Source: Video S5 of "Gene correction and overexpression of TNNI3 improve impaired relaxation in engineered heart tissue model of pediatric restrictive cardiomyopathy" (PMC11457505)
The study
The authors make induced pluripotent stem cells from a child with restrictive cardiomyopathy carrying a heterozygous TNNI3 (cardiac troponin I) R170W mutation, turn them into heart muscle cells, and build engineered heart tissues (EHTs). They compare these with tissues from a gene-corrected isogenic line and from a patient line with added normal TNNI3.

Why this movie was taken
It is an example of the recordings used to measure contraction and relaxation. It shows a patient-line (R170W) EHT, cells in a fibrin/Matrigel gel cast between flexible silicone (PDMS) pillars, paced electrically at 1 Hz, about 2 weeks after casting. The view is a single greyscale transmitted-light panel with no fluorescent marker. Pillar movement was tracked along one direction and converted to force. Pillars are 12 mm long and 1.2 mm in diameter. The stated capture scale is 3.79 µm per pixel, but whether this file keeps it is unsure. Frame rate is not given; no clock, scale bar or labels are visible in the two frames checked.

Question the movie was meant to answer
How do the pillar and attached tissue move over time during 1 Hz pacing?

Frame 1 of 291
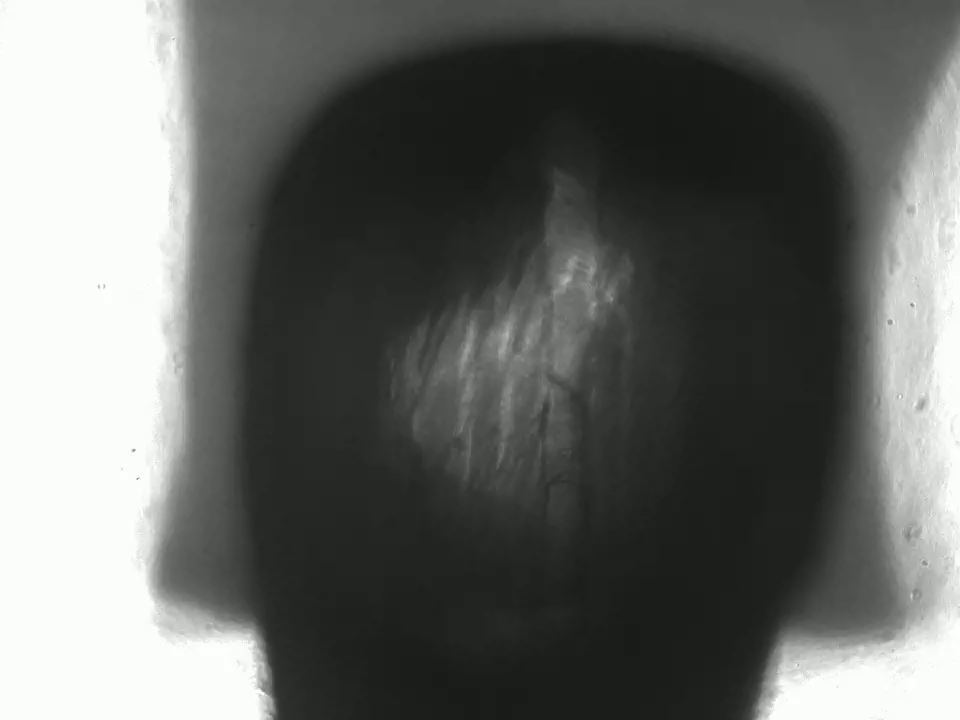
Heart muscle cells derived from the patient's iPSCs have formed a small engineered muscle anchored on flexible PDMS pillars, so each beat should bend the pillars and each relaxation let them spring back. A pacing pulse normally depolarises the cells and triggers calcium release. Calcium binds troponin C, troponin I releases its hold on actin, and myosin pulls. As calcium is pumped away, troponin I blocks the filaments again and the muscle lengthens. In other work, R170W troponin I strongly raised the calcium sensitivity of skinned guinea-pig heart fibres [PMC7077804], and restrictive-cardiomyopathy mutations often impair this switch-off, so the return stroke matters here as much as the pull. Both normal and R170W troponin I are probably present, since the mutation is heterozygous.

The tissue has compacted into a dense body that blocks most of the light. Its rounded end probably encases one pillar tip, as side views of such tissues show, and narrows into a thick band that leaves the field, presumably toward the opposite pillar. Its smooth, continuous edge suggests that the cells and remodelled fibrin hold together under tension. The brighter centre is probably where light passes through the clear pillar. Its streaks run roughly along the band and may be aligned tissue bundles, but the straight central strip also appears in the gene-corrected tissue, so it may belong to the pillar; sarcomeres are not resolved. One frame cannot show whether the muscle is contracting or at rest, so this position serves only as the starting reference.

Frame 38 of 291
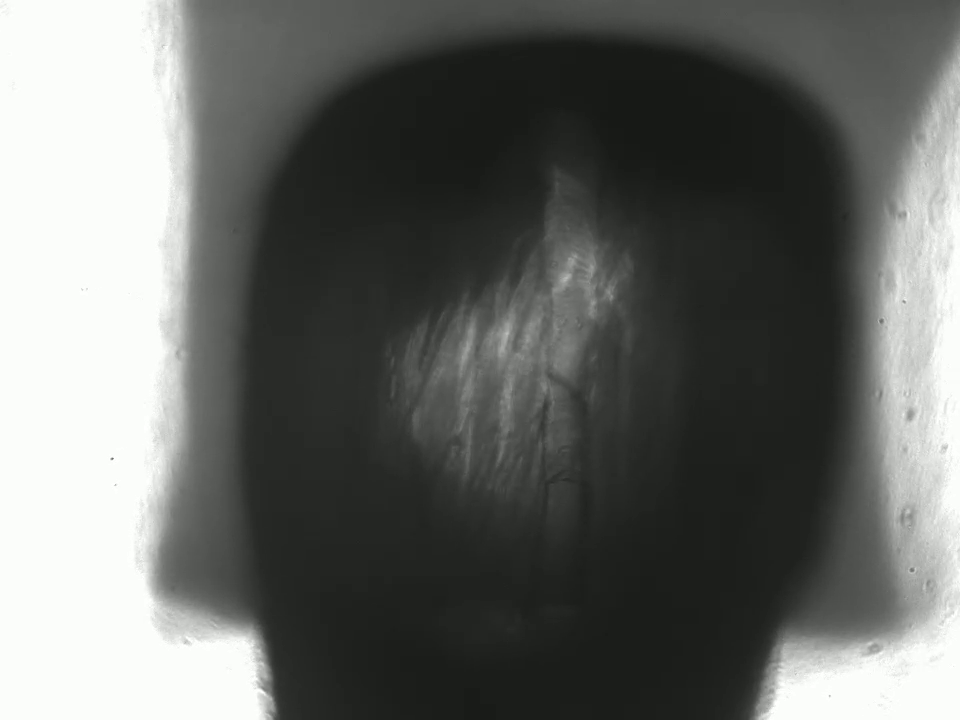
The muscle has made one twitch and relaxed again, so the near match between the previous and current frames hides a beat. After a last trace of return in the opening frames, the tissue barely moves until about frame 14. Its rounded end and inner streaks then shift in step toward the exiting band, are close to their furthest at 19, keep over half of that pull at 26, and are largely back by 32. Starting and returning together suggests that the cells were activated nearly together and that the gel passed their force to the pillar. The rounded outline travels only about two-thirds as far as the streaks, so either the far end stretches or its visible edge lies at a level of the pillar that bends less.

Underneath, calcium was probably released from troponin as it was cleared, letting the stretched pillar and tissue elasticity pull the muscle back. The displacement left at frame 26 may reflect sustained cross-bridge activity, but it cannot be attributed to R170W without the corrected tissue. Frame 1 now looks like the last part of a previous beat's relaxation.

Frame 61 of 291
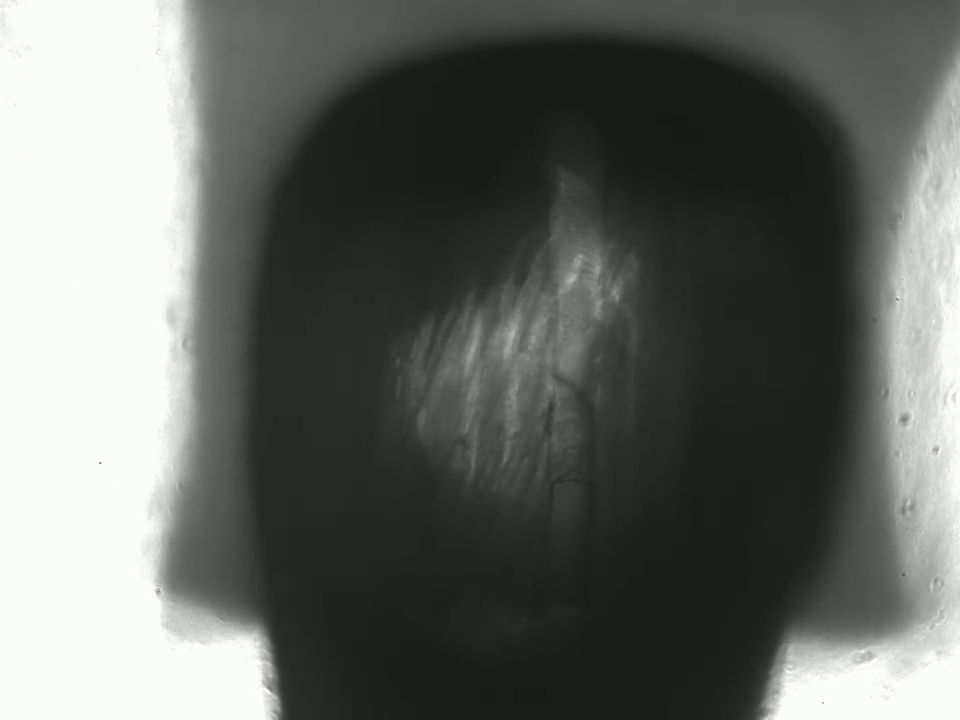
The engineered muscle fires a second twitch and comes back almost to its resting position along its axis. It stays at rest through frame 42 and is already shortening by 46. The inner streaks are nearly at their furthest toward the exiting band by 49, peak around 51 to 52 and are still held at 53. About two-thirds of the pull is lost by 57 and only a tenth remains at 61. The rounded end follows by about two-thirds as much, while the paler flanking shoulders stay almost still along the axis. The shoulders are therefore probably the stiff base from which the pillar hangs, not the bending pillar itself.

Onset follows the previous one by roughly 30 frames, which fits one beat per pacing pulse; if pacing is 1 Hz, the recording runs near 30 frames per second. The fast rise fits near-synchronous calcium release recruiting cross-bridges. The short hold and more gradual return probably reflect calcium removal and cross-bridge detachment, with pillar recoil. Slow release could involve R170W, but immature iPSC-derived muscle also relaxes slowly.

During the return, tissue and shoulders also begin to move sideways together. Since the base takes part, this is unlikely to come from the twitch alone, and axial tracking would miss it.

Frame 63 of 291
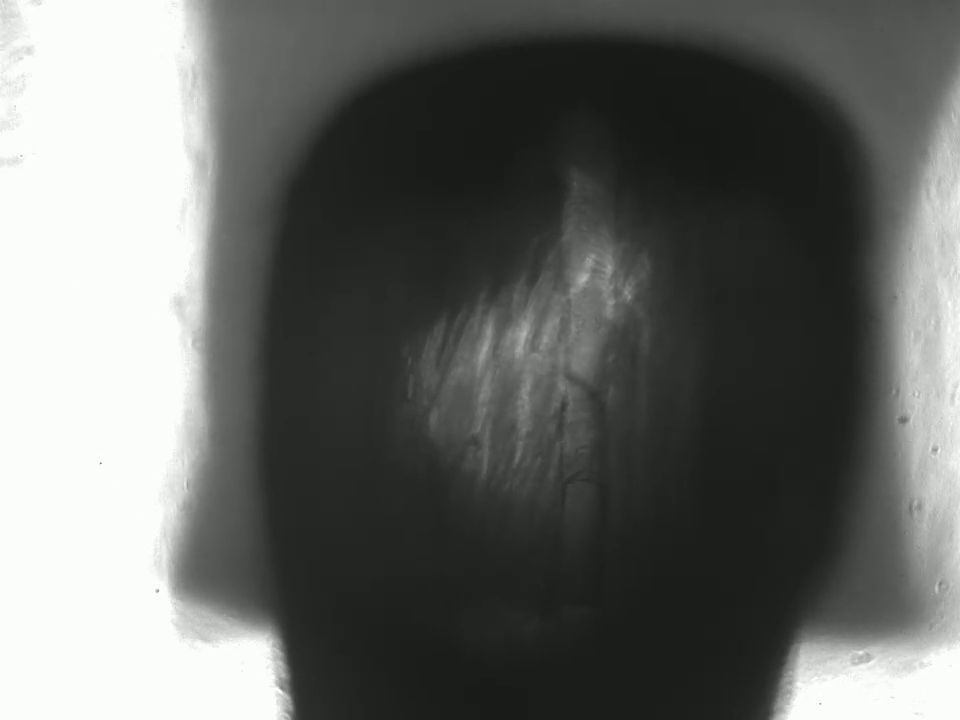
The muscle stays relaxed between beats, and this short interval holds no new twitch. The tissue, its inner streaks and the flanking shoulders instead swing sideways together, across the pulling axis. The first step is nearly twice the second, and the two add up to about three-quarters of a full twitch, while the rounded end barely moves along the band. Neighbouring streaks keep their spacing, so nothing suggests cross-bridges shortening the muscle, and the next beat is not expected until about frame 75 at the rhythm seen so far.

The swing is probably passive. The shoulders, which hardly follow a twitch, here move as far as the tissue, so the support that carries the pillar has probably shifted and taken the muscle with it; recoil from the last beat alone would not do this. Several nearby specks stay put while others close to the tissue are dragged along. That argues against a whole-image shift, and against the dish and its medium moving bodily, unless those specks lie on the optics. The sideways movement should not be counted as contraction or slow relaxation.

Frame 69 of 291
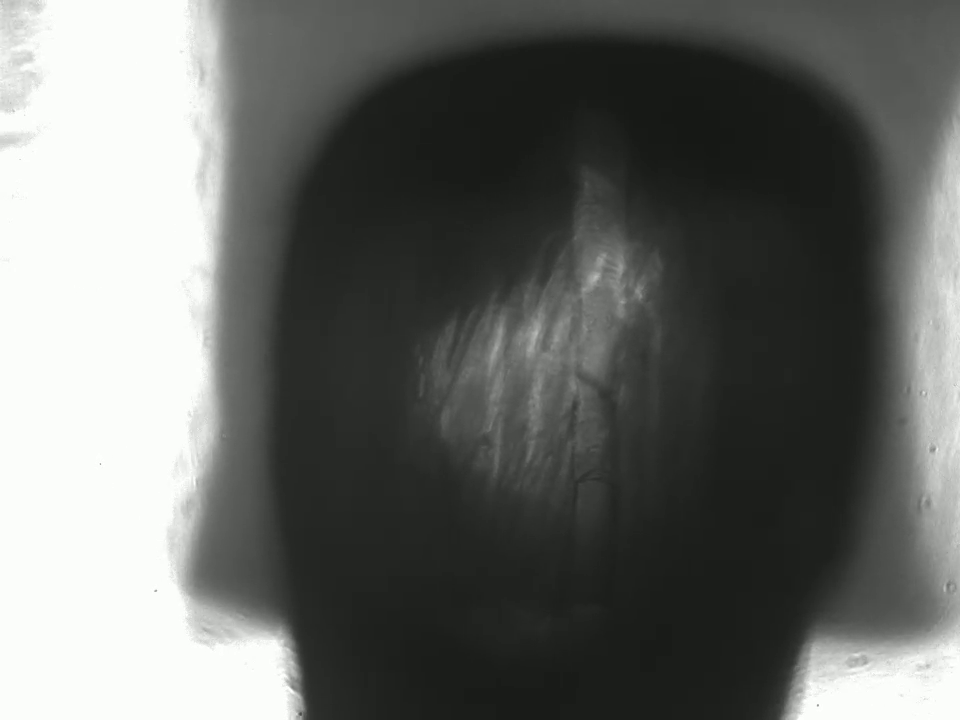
The muscle remains in its resting phase, with no active shortening between beats, while it and its support keep moving sideways. The rounded end, the streaks and the flanking shoulders move together across the pulling axis in small steps that add up to almost as much as in the preceding two frames, with almost no net change along the band. The streaks keep their spacing, so the drift carries the tissue without visibly deforming it.

The cells are probably between calcium transients, with troponin I largely holding myosin off actin and the pillar's elasticity balancing resting tension. Contraction that bypassed the long axis is unlikely, since the streaks run along the band and any pull should follow them. The drift keeps one direction and takes the shoulders with it, which fits movement of the pillar holder better than leftover recoil. Some specks stay fixed while others near the tissue travel with it. Particles dragged along by the moving tissue would explain the second group, whereas a moving dish should have shifted both. What moved the holder is not visible. Incomplete relaxation cannot be inferred from this drift.

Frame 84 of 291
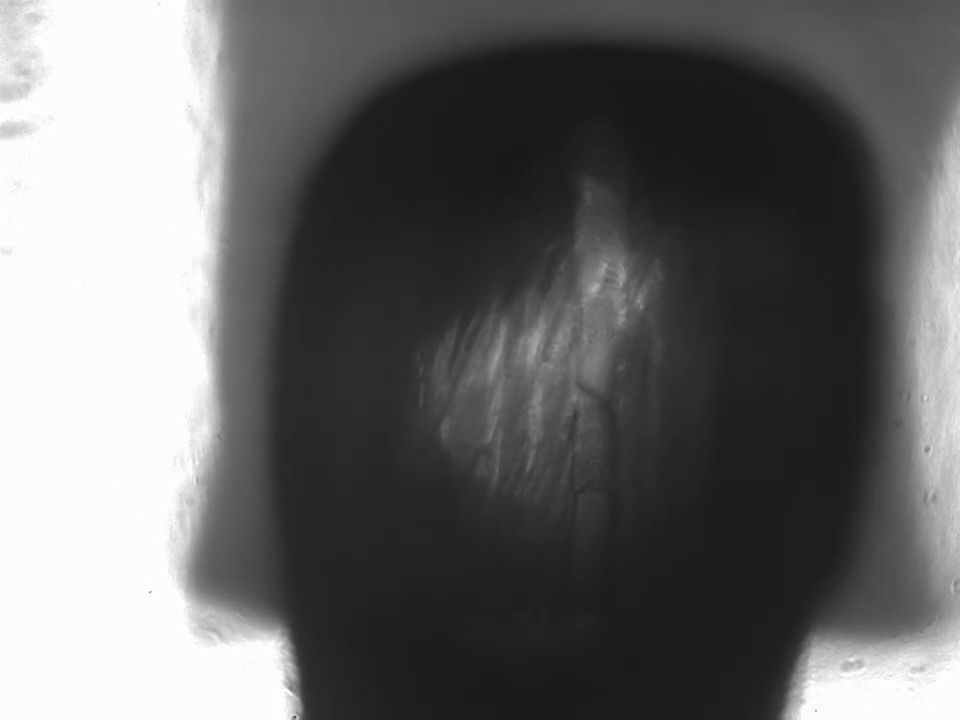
The engineered muscle fires its third twitch on schedule and is already well into relaxation at the current frame. It stays at rest through frame 74, then its inner streaks shift together toward the exiting band by 77, reach their furthest around 79 to 81, and have given back about two-fifths of that by 84. Onset comes about 30 frames after the previous one, as expected if each pacing pulse captures the tissue.

Most of the pull develops within a few frames, which fits near-synchronous calcium release freeing actin from troponin I's block. At 84, calcium is probably falling while enough cross-bridges stay attached to keep the pillar partly bent, so this is mid-beat, not a raised resting position.

The sideways drift runs on a little to about frame 73, then swings part of the way back, tissue and shoulders together, as a disturbed elastic support might settle. The beat itself runs along the band and leaves the shoulders' lower edges almost still, so the two movements are separate and the shoulders again look like stiff support.

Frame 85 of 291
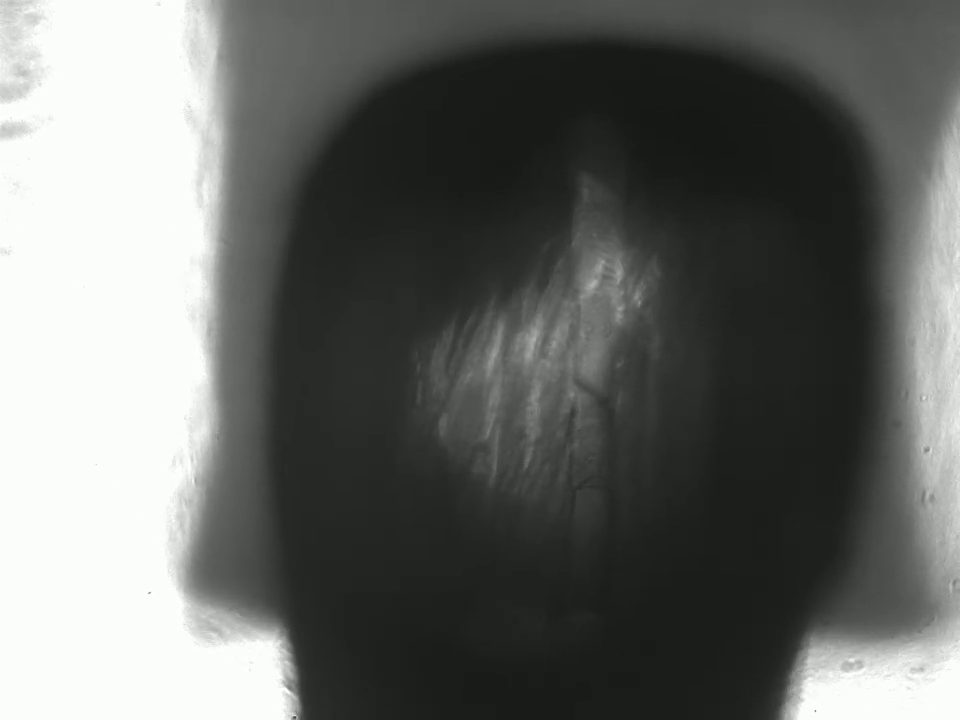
The engineered muscle is in the fast part of relaxation from its third twitch, and in this single frame its inner streaks give back roughly another sixth of the full pull, toward the rounded end. The streaks and the cracks beside them move together without obvious change in spacing, so the centre is released as a unit. Calcium is probably still falling, so troponin I can block actin again, cross-bridges let go, and the bent pillar pulls the muscle out.

The tissue also steps sideways by a similar amount, continuing the swing back, and the flanking shoulder goes about half as far while hardly moving along the band. Sideways motion is thus shared with the support, whereas axial motion belongs mainly to the muscle. A small shift of the holder, enlarged by swing of the flexible pillar, added to active relaxation would fit. One frame interval cannot give a relaxation rate or reveal an R170W effect.

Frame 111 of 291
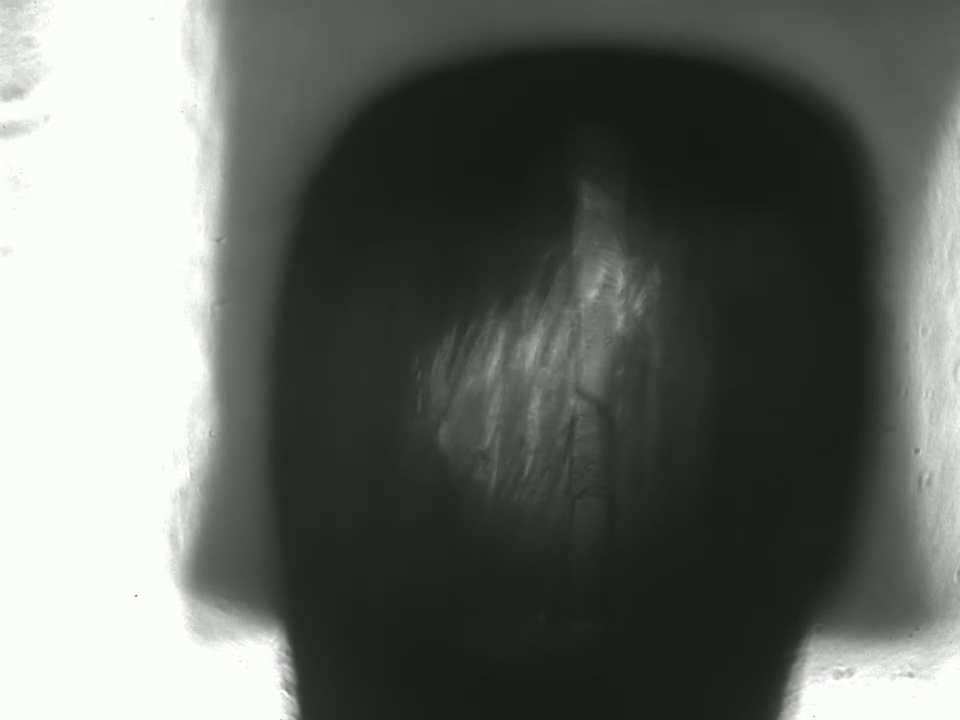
The engineered muscle finishes relaxing from its third twitch, rests, and then fires a fourth, so the current frame catches it contracted, just past the peak. Its streaks still hold almost half of the pull at frame 85, give most of that back toward the rounded end by 88, and lose the last remnant by about 94. They hold nearly still through 102. By 107 they have shifted toward the exiting band; the pull is greatest around 109 to 110, and at 111 it has begun to ease. Onset again follows the previous one by roughly 30 frames, consistent with each pacing pulse capturing the tissue.

The flat rest suggests that calcium falls far enough for axial motion to settle before the next pulse, although some resting cross-bridge tension could persist unseen. The streaks and cracks shift by similar amounts, as expected if they sit over the rigid pillar tip, so much of the shortening probably occurs in the band out of view. The rounded outline moves only about two-thirds as far, so the far end either stretches or is seen at a level where the pillar bends less. The shoulders barely follow, as expected of stiffer support.

Sideways drift has little net effect here, while loose particles in the medium keep drifting, which suggests slow flow without proving it moved the pillar earlier.

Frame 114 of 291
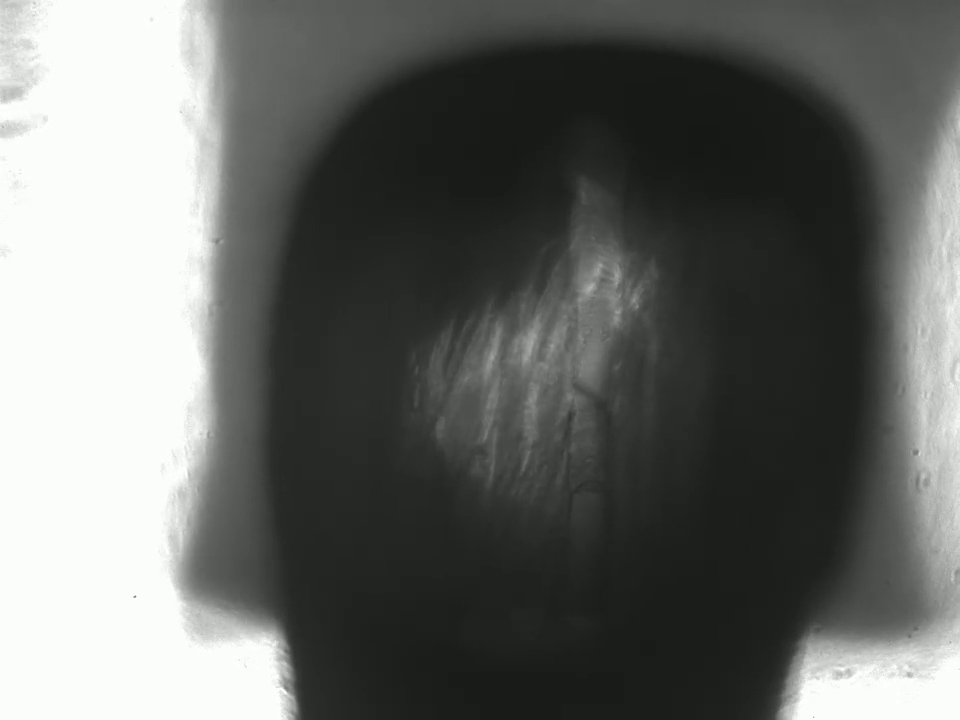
The engineered muscle is relaxing from its fourth twitch, with release already under way and gathering pace. Its inner streaks and cracks give ground slowly at first, then slip back toward the rounded end more clearly by frame 114, when about two-fifths of the pull is gone. They keep their spacing, so the centre is paid out as a unit. Calcium has probably fallen enough for troponin I to block more actin. Detaching cross-bridges then outnumber new ones, and the bent pillar can pull the muscle longer.

The third twitch was released to almost the same degree at frame 84, 30 frames earlier, so the timing repeats closely from beat to beat, as expected of regular capture by the pacing. Such consistency makes an average over beats meaningful, but does not show whether R170W slows release. Part of the slow start is a repeated picture within this interval, so frame-by-frame rates should not be trusted.

Tissue and shoulder marks also step slightly sideways together, while the shoulders show little axial return, so that component still looks passive and separate from relaxation.

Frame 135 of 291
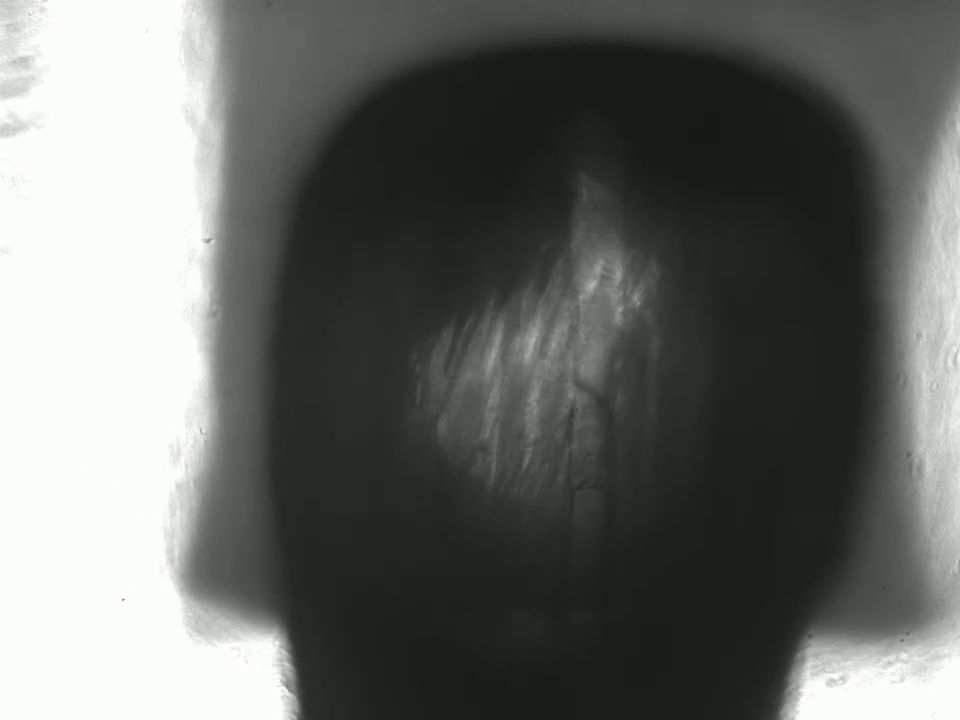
The engineered muscle completes its fourth relaxation, rests, and begins a fifth twitch, so the current frame catches it shortening again rather than at rest. Most of the remaining return is over by frame 117, only a small remnant follows by 121, and the streaks then hold nearly still along the band through 131. By 135 they have been pulled partway back toward the exiting band, again about 30 frames after the previous onset, as expected of regular pacing capture.

This tail fits calcium falling low enough for troponin I to block most actin sites, so that few cross-bridges resist the pillar's recoil; the new pull presumably follows renewed calcium release. The flat rest argues against beats fusing at this rate, but cannot reveal a constant resting tension.

The tissue shows little net sideways movement while particles in the medium keep drifting, so drift of the medium does not necessarily carry the pillar along, which weakens flow as a simple explanation for the earlier swing.

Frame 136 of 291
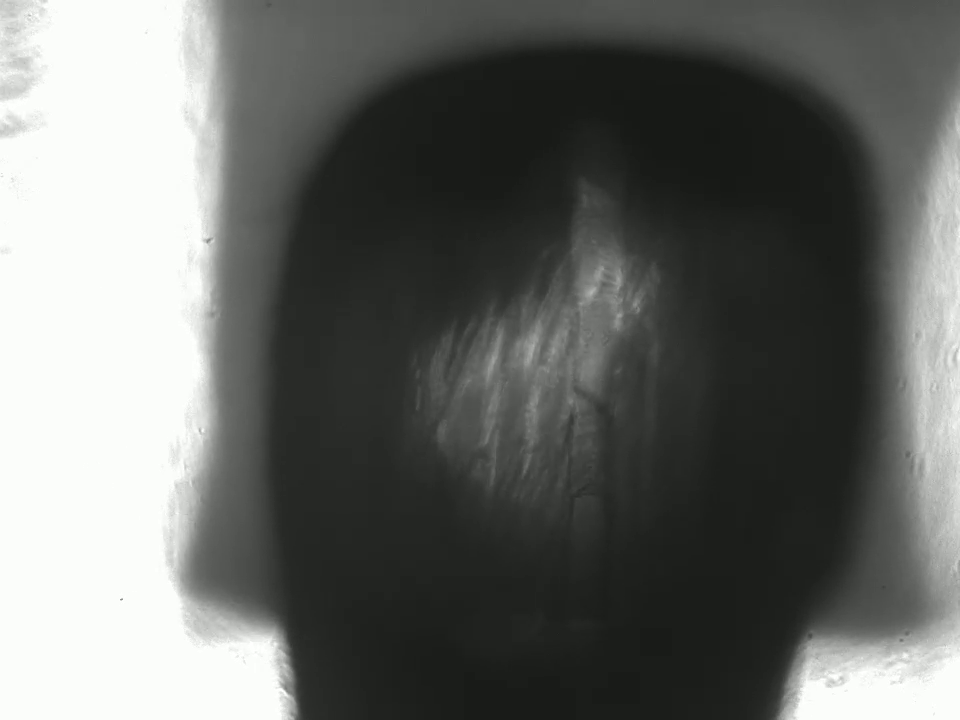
The engineered muscle is in the fast upstroke of its fifth twitch. Between these two frames the central cracks and the pointed bright strip are pulled a further clear step toward the exiting band, to about four-fifths of the full excursion seen in earlier beats. The rounded end follows by only about two-thirds as much. The central marks keep roughly their spacing, so the tissue over the pillar is still mostly carried, with the shortening probably generated largely in the band out of view. The side streaks are harder to follow over one frame.

The step is more than twice the one-frame loss seen in relaxation at frame 85. Calcium flooding the troponin sites and recruiting cross-bridges faster than they detach would give a fast rise, while the pillar stores the work as bending. However, the file repeats one picture on either side of this step and seems to skip one between, so the step probably covers two recorded intervals; over other beats the upstroke is only slightly faster than the steepest release. Sideways movement is negligible and the shoulders' lower edges stay put, so this is axial, active pull. A quick rise says nothing about R170W, whose expected effect is on release.

